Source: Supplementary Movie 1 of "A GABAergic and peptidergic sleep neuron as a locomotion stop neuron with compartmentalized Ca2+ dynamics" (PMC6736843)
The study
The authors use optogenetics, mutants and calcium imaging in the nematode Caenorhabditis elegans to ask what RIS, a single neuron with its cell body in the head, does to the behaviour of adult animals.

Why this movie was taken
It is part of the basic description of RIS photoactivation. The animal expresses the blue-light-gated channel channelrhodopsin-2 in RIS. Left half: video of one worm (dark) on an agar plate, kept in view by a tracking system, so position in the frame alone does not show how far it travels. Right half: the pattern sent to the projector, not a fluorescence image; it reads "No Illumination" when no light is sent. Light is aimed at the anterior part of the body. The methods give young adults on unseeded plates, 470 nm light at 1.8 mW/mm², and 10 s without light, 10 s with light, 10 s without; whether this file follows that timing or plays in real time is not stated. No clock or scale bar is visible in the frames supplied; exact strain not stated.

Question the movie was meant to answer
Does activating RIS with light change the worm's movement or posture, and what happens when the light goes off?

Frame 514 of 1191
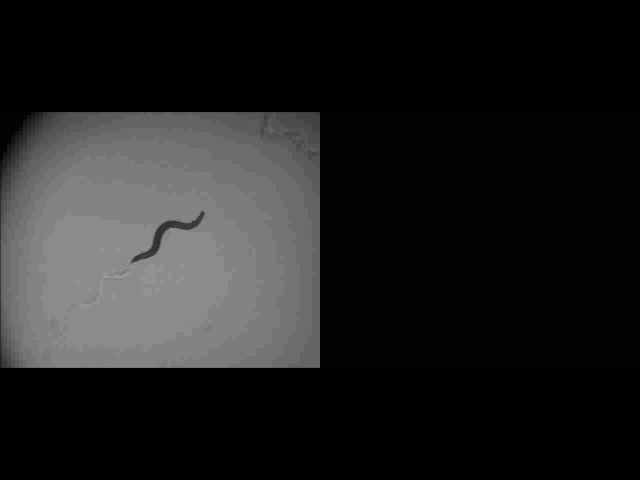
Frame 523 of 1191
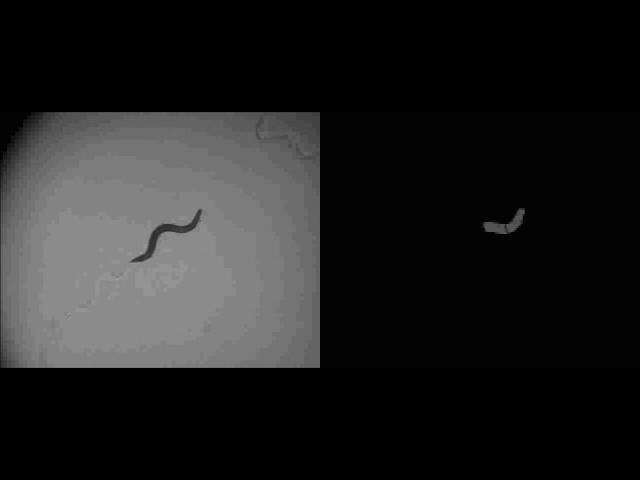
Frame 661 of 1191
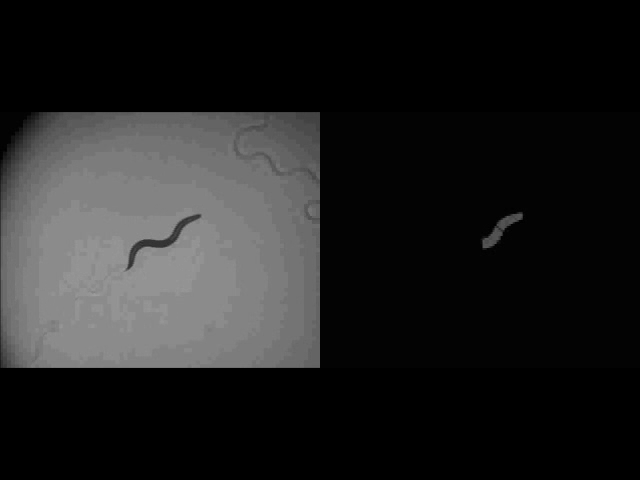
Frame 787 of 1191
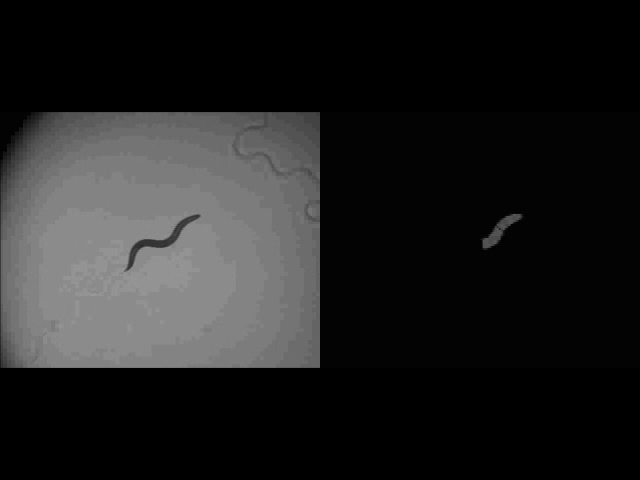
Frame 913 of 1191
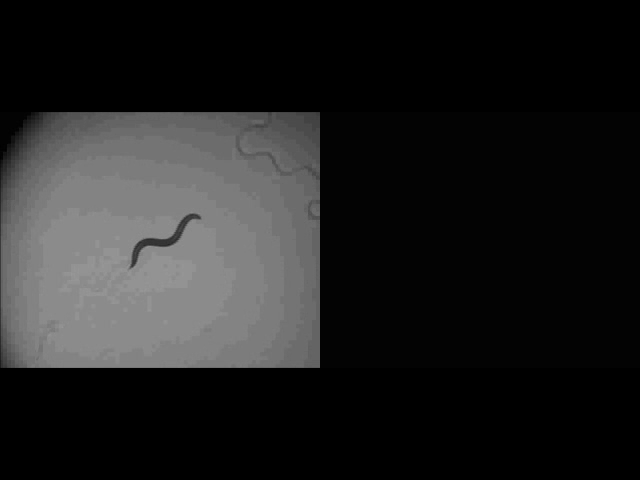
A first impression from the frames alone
Sustained light halts forward crawling with the body bends held, and the block does not break through. Seen: bends still travel tailward just after the light starts. By about frame 590 the trunk stops, and it keeps the same alternating bends beside the same track until after light-off near 823. It does not reverse, coil, shorten or resume part-way. Known: channelrhodopsin-2 partly desensitizes in steady light, blue light alone usually speeds worms up, and RIS releases GABA and FLP-11. Inference: RIS probably stops the travelling rhythm without collapsing or cramping the body. Its output stays above the arrest threshold despite any loss of channel current. Passive holding by the agar remains possible.

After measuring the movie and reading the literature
Activating one neuron freezes a crawling worm mid-bend
In this one filmed worm, lighting the RIS neuron stops crawling within about 80 frames and holds the trunk bends until the light goes off, which is what the source paper itself reports and plots.

The observation holds for the one worm filmed, and it is the headline result of the source paper. The movie alone cannot show why: it has no retinal-free control, mutant, muscle signal or liquid assay.

The worm crawls forward until light reaches its front half at frame 523. Its bends keep travelling tailward at first, at 0.57% of body length per frame, halve by frames 540-580, and stop by about frame 600. From then until light-off, forward travel above 0.1% per frame occurs in 0 of 111 comparisons, against 144 of 146 before the light. The trunk keeps its curvature (rms 0.0434 in both halves). The video is not stuck: the projector mask keeps being recomputed.

The hold is not perfect. The front bend flattens by about 30%, the body lengthens about 2%, and the bends creep headward by 2% of body length, mostly late in the light. After light-off a brief backward wave precedes forward crawling. The paper reports the lengthening, mainly anterior, and post-light reversals.

None of three other movies opened tests the same stop. In Movie 2, with all GABA neurons lit, the same measurement detects a breakthrough under light, and trunk curvature falls from 0.039 to 0.022 beforehand, although a slow wave persists. Movie 3 shows muscle calcium alternation suppressed by RIS light in one immobilized worm. Movie 4 was too speckled under light to judge.

The inference that RIS stops the rhythm without collapsing the body is supported by the paper in other animals: no slowing without retinal, slowed muscle and cholinergic neuron calcium oscillations, unchanged synaptic events and muscle action potentials not obviously silenced. GABA speeds the stop and FLP-11 sustains it. Against a simple release-only account, unc-9 gap-junction mutants did not stop more, though they move slowly anyway. Passive holding by agar is unlikely as sole cause, but a contribution is not excluded. The threshold and desensitization claim is untested.

Figure 1c appears, by eye, to plot this same recording with colours inverted, and the text calls the bending angles 'frozen'. The nearest other paper opened, PMC4805538, had shown that lighting RIS immobilizes awake worms and that flp-11 mutants instead move more.

Verdict: real, already in the source paper, nothing left as new.

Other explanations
1. Passive holding by agar or body elasticity, as sole cause: about 6%. For: no muscle signal in the movie; front bend flattens. Against: trunk rms curvature constant (0.0434), whereas in Movie 2 it falls 0.039 to 0.022 by frames 280-305 during the slowed phase; one worm, different optics and stimulus, and a slow wave remains there (0.05-0.19), so fading is partly confounded with movement. Paper: mPSCs and muscle Ca2+ maintained. A contribution of the substrate is not excluded.
2. Blue light without the channel: about 1%. Against: -ATR.
3. Spontaneous pause: about 2%. Against: locked to light on and off here, and paper group data.
4. Frozen or repeated video: under 1%.
5. Off-target expression: about 3%. Methods report it at 25 C and rear at 20 C.

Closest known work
PMC6736843 (source; opened): same finding, same movie, probably the same recording plotted in Fig. 1c. Nothing is left as new.
PMC4805538 (Turek 2016, eLife; opened, passages): nearest other paper. RIS::ChR2 light makes awake wild-type worms immobile; flp-11 mutants move more instead; it cites the group's 2013 report that quiescence persists in unc-25. Differs: nose tracking in microchambers; no posture hold described in the passages read.
PMC8560089 (search opening only): optogenetic muscle inhibition and undulation phase; different perturbation.
PMC7617803 (search opening only): FLP-11 receptor DMSR-1 in sleep.

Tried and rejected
First segmentation caught the dark corner and border, discarded. Stage registration locked to zero shift even during crawling, so it failed its positive control; replaced by matching the agar track. Raw frame difference follows 18-frame refreshes; curvature used. Movie 3's raw half jumps in brightness with the light, not used as Ca2+ evidence. Movie 4 pixel counts rise with light-on speckle and say nothing about oscillation. My first draft said Movie 2's bends fade 'during the stop'; a slow wave remains there, so this is now weakened.

